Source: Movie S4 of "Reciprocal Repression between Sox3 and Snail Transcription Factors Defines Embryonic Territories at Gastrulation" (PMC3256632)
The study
The authors change the levels or function of two transcription factors, Snail2 and Sox3, in cultured chick embryos by electroporation, and follow how epiblast cells (the upper cell layer) behave near the primitive streak, the midline structure where cells normally move inside the embryo (ingress) at gastrulation.

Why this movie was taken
It is the tracking version of Movie S3. Embryos were electroporated at stage HH2 on the left side of the epiblast with GFP plus Snail2. Confocal time-lapse began 6 h later, at stage HH3+, with one image every 10 min for 8 h at 38°C. Some GFP-positive cells were followed by hand with the ImageJ Manual Tracking plug-in. Single panel on black, without the embryo image: each dot is the current position of one tracked cell, each line its path so far; colours only tell cells apart. The streak and midline are not marked in the frames. No clock or scale bar; scale not given.

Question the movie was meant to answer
How do individual cells overexpressing Snail2 move relative to the primitive streak, and do they ingress?

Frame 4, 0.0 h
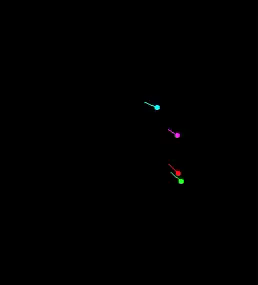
The system is the chick epiblast during gastrulation, an epithelial sheet whose cells are held together by cadherin junctions and rest on a basement membrane. Normally, cells carried to the primitive streak breach that membrane, lose their epithelial junctions and ingress to form mesoderm and endoderm, while cells that stay outside become ectoderm. In other systems Snail2 promotes this epithelial-to-mesenchymal transition, partly by repressing E-cadherin, but in chick epiblast its sufficiency is disputed: one later study found that forced Snail2 did not drive cells out of the sheet (PMC4838233). Sox3 is characteristic of ectoderm (PMC7511600). Here Snail2 is forced on in left-sided epiblast cells, with GFP as a co-electroporated tracer. The test is whether these cells travel to the streak and ingress, leave the sheet elsewhere, or stay put.

Four cells are being followed, and they are already moving in broadly the same direction: each has a short, nearly straight path, and the two close neighbours run almost parallel. Such agreement could come from the whole sheet flowing, from directed migration of each cell, or from drift of the embryo. Because the cells lie on the embryo's left, the movement is probably toward the midline, but the streak is not marked. Nothing yet shows ingression, and flat tracks without the embryo image cannot reveal depth.

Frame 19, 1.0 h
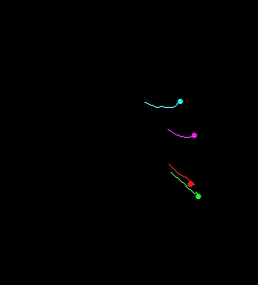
All four Snail2-electroporated cells keep travelling in the presumed midline direction, but their paths now fan out: the two upper cells curve away from the lower pair, which continue diagonally. A uniform drift of the embryo would move every cell alike, so drift alone no longer explains the tracks, though it may still contribute. The outermost cell advances furthest, narrowing its mediolateral gap to the next cell, while the group spreads along the other axis. This pattern fits an epiblast that converges toward the streak and lengthens along it, carrying its cells; individually directed migration would also fit.

The two close neighbours stay nearly the same distance apart for most of the hour, as cells still held in one sheet would. They separate at the end, when one steps back slightly; that single step could be manual tracking error. So Snail2 has not visibly stopped or scattered these cells, and ingression remains untested.

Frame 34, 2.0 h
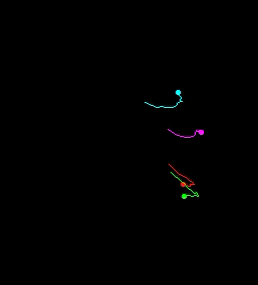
The two lower Snail2 cells have reversed and now move back, away from the midline, as cells might if they had reached the streak, ingressed and begun migrating out laterally as mesoderm. The earlier backward step now looks like the true start of this reversal rather than tracking error: the neighbour turned about 10 minutes later, and both kept retreating for the rest of the hour, roughly side by side and more slowly than they came in. In the embryo movie these tracks were drawn from, this pair had run ahead of most labelled cells and turned close to the midline. The labelled cells around them were still flowing inward while the pair went out. A recoil or reversal of the whole sheet would carry neighbours the same way, so the opposed movement favours a separate, probably deeper, layer.

The upper cells also slow. One still edges inward after a sideways step and reaches the medial border of the labelled cells, at the streak. The outermost mostly shifts along the other axis, then slips back slightly. With one cell advancing as others retreat, embryo drift alone cannot explain the turns.

Ingression remains an inference, because flat tracks show no depth. The outermost cell turned short of the midline, so not every turn need mark arrival there.

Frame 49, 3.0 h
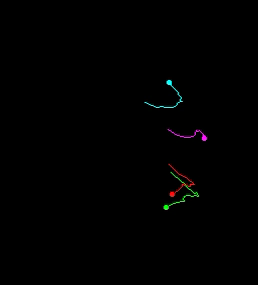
Three of the four Snail2 cells now move away from the midline, and their routes look more like new migration than recoil. The lower neighbours do not retrace their inward paths. They drift slowly along the other axis, then turn outward and speed up from about 2.7 h, one clearly ahead of the other. The leader passes its starting mediolateral level, which passive relaxation would hardly produce. The outermost cell's small slip at 2.0 h was the start of a sustained retreat, fastest early in this hour and heading obliquely the opposite way from the lower pair.

This divergence fits mesoderm leaving the streak; in other studies of chick embryos, FGF8 from the streak repels ingressed cells (PMC3394114). A swirling epiblast flow could also turn cells outward, but in the embryo movie the labelled cells around all three still move inward, which argues against it. The innermost cell still inches inward while shifting along the other axis and now sits on the medial border of the labelled cells, at the streak midline. It has arrived without leaving, perhaps because it has not ingressed yet. Without depth, ingression remains unproven.

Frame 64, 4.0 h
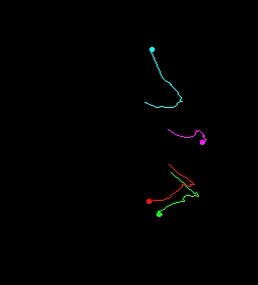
The Snail2 cells keep dispersing away from the midline, now at more independent speeds, as loosely attached mesenchymal cells might. In the lower pair, the earlier leader stalls from about 3.3 h and hovers, while its neighbour keeps going, fastest around 3.5 to 3.7 h, and overtakes it, ending well beyond its own starting mediolateral level. A coherent sheet would tend to carry such close neighbours together, so this mildly favours individual migration, although shear within a flow could also reorder them.

The outermost cell accelerates near 3.5 h and heads increasingly along the other axis, still diverging from the lower pair, then slows. This widening fan fits mesoderm spreading from the streak.

The innermost cell stops advancing soon after 3.1 h, pauses, and takes one small outward step at the end. In the embryo movie it sits throughout on the streak midline, which itself hardly moves this hour, so it has stopped because it is at the streak. The last step is too small to count as departure. Depth is still invisible, so ingression remains inferred.

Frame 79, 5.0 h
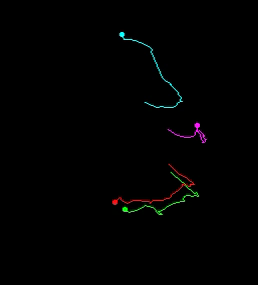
Three of the four Snail2 cells now travel steadily outward, as mesoderm leaving the streak would. The lower pair cover almost equal mediolateral distances over the hour, but not in step: the front cell surges first, until about 4.2 h, then slows, while the stalled neighbour resumes and gradually regains the lost ground. Its stall was therefore a pause rather than an end to migration. The initially outermost cell bends from its axial course into a mostly lateral one after about 4.2 h and passes its starting mediolateral level. All three now lie beyond where they began, which further weakens elastic recoil as the explanation.

The innermost cell moves mainly along the axis, closely retracing its last path, and goes only slightly outward. This is not a departure: in the embryo movie the streak itself shifts along the axis by the same amount, and the cell stays on its midline. It is being carried with the streak. The embryo or its streak is therefore drifting along the axis, but this hour that drift has almost no mediolateral part, so it cannot account for the outward travel of the other three. Ingression remains inferred, because depth is not shown.

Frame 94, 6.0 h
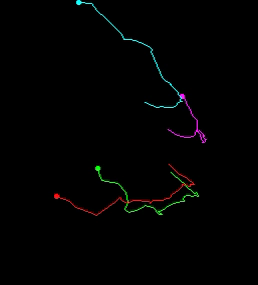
Three Snail2 cells keep dispersing outward, while the innermost stays in the streak. Its path bends obliquely outward from about 5.2 h and looks like a late departure, but in the embryo movie the streak midline shifts by the same amount in the same direction, and the cell remains on it. Its track therefore reports movement of the streak or the whole embryo rather than migration as mesoderm.

The lower pair finally break apart. At first the front cell angles one way along the axis while its neighbour turns the other way, crossing the leader's old trail, and their separation grows about fourfold over the hour. A shared drift cannot change the distance between two cells, so this local divergence favours loosely attached, individually migrating cells over a coherent sheet. The front cell also outruns the streak's own outward shift about fourfold, and its neighbour about twofold.

From 5.5 h these two and the innermost cell shift by similar amounts along the axis, as expected if the streak's movement is added to their own. The initially outermost cell reaches the field edge near 5.7 h; its later sideways step and halt there may reflect lost tracking. Ingression still cannot be seen directly.

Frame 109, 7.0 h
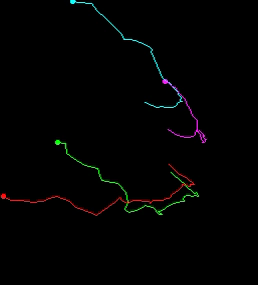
The lower Snail2 cells keep moving away from the streak, each at its own pace, as individually migrating mesoderm would. The former close neighbours separate about another 1.5-fold. The leader moves almost straight laterally, fastest after 6.3 h, and reaches the field edge. The other cell moves quickly and obliquely until about 6.5 h, shifts along the axis, pauses, then resumes outward. Early in the hour these two shift in opposite axial directions, so drift shared by the tissue adds to their movement but does not explain it.

The innermost cell advances slowly and passes its starting mediolateral level, but it has not dispersed. The streak midline has moved outward nearly as far this hour, and in the embryo movie the cell still lies at or within a few percent of the field width of it. The cell's path overlies the route the initially outermost cell took hours earlier only because the streak has been displaced there, so the overlap is not evidence of a shared guidance cue.

The initially outermost cell remains pinned at the field edge after 6.2 h, probably because it has left view. Dispersal supports ingression of three cells, but depth remains unseen.

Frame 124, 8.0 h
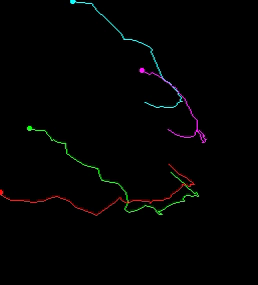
The lower Snail2 cell still in view keeps migrating away from the streak, as mesoderm does, lingering early in the hour and accelerating afterwards. Its axial and lateral displacements are nearly parallel to those of the innermost cell, but about half of the innermost cell's outward movement is the continuing shift of the streak itself. Only after about 7.3 h does the innermost cell separate slightly from the midline, bending laterally off the route it had overlain. This may be the start of its departure, though the labelled cell under the track is dim there, so its identity is less sure. The other two tracks sit at the field edge and no longer report movement.

Across 8 h, all four cells went inward. Three turned between about 1 and 2 h and dispersed far from the streak, while the fourth reached the midline and stayed with it for hours. The first three fit Snail2 cells ingressing at the streak rather than scattering where they began. Tracks of GFP-only cells from the same study show the same mixture, three turning outward and one staying near the midline. Without depth, these tracks prove neither ingression nor that Snail2 caused it.

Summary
In the gastrulating chick epiblast, an epithelial sheet flows toward the primitive streak, where cells lose their junctions, breach the basement membrane and leave as migrating mesoderm or endoderm. Whether Snail2 alone can drive this in chick epiblast is disputed in other work (PMC4838233). Here four left-sided cells carrying forced Snail2 first moved together toward the midline (0 to about 1 h), as cells in one sheet would. Three then turned: the lower neighbours near 1 h, close to the midline, and the outermost cell by about 2 h, short of it. After slow movement near the turn, the lower pair sped outward from about 2.7 h, and the outermost cell left obliquely along the axis. By 5 h all three lay beyond their starting mediolateral levels. The neighbours changed order and then separated markedly between 5 and 6 h, as loosely attached mesenchymal cells might. The fourth, innermost cell reached the streak by about 2 h and stayed on its midline until about 7.3 h. Its later outward path mostly follows a shift of the streak itself, seen in the embryo movie these tracks were drawn from. Two tracks reached the field edge, near 5.7 h and by 7 h, so only two still reported movement at the end.

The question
Partly. Three cells show the path expected of cells that reach the streak, ingress and migrate out as mesoderm: inward at 0 to 1 h, a turn between 1 and 2 h, then a long outward dispersal. They went outward from 1 to 4 h while labelled cells around them still moved inward, which argues against recoil, drift or a reversed sheet flow and favours a second layer. The fourth cell converged but did not disperse, and separated only slightly from the midline in the last 40 minutes. Ingression itself is not shown, because the tracks carry no depth. In the study's GFP-only tracks, three of four cells also turn outward and one stays near the midline, whereas four Sox3-overexpressing cells converge without sustained outward dispersal. So these Snail2 cells behave much like controls, and four hand-picked tracks cannot say whether Snail2 caused, hastened or increased ingression.

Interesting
The innermost cell began at almost the same mediolateral level as the lower pair, yet remained at the streak for over 5 h while they left at once. Local streak state, axial position or Snail2 dose may set departure. Confidence in the long stay is high, in the cause low. Test: correlate GFP or tagged Snail2 level, and axial position, with time spent in the streak in many cells.

Outgoing cells passed through a region where labelled cells were still flowing in. Outward mesoderm probably moves beneath incoming epiblast. Confidence is moderate to high for the opposed movement, moderate for the two layers. Test: image membranes, E-cadherin and basement membrane in depth.

From 4 to 8 h the streak itself shifts outward and, more, along the axis, enough to make a stationary cell look migratory. Embryo drift or axis elongation could do this. Confidence in the shift is high, in its cause low. Test: measure each track relative to the streak and to unlabelled neighbours.

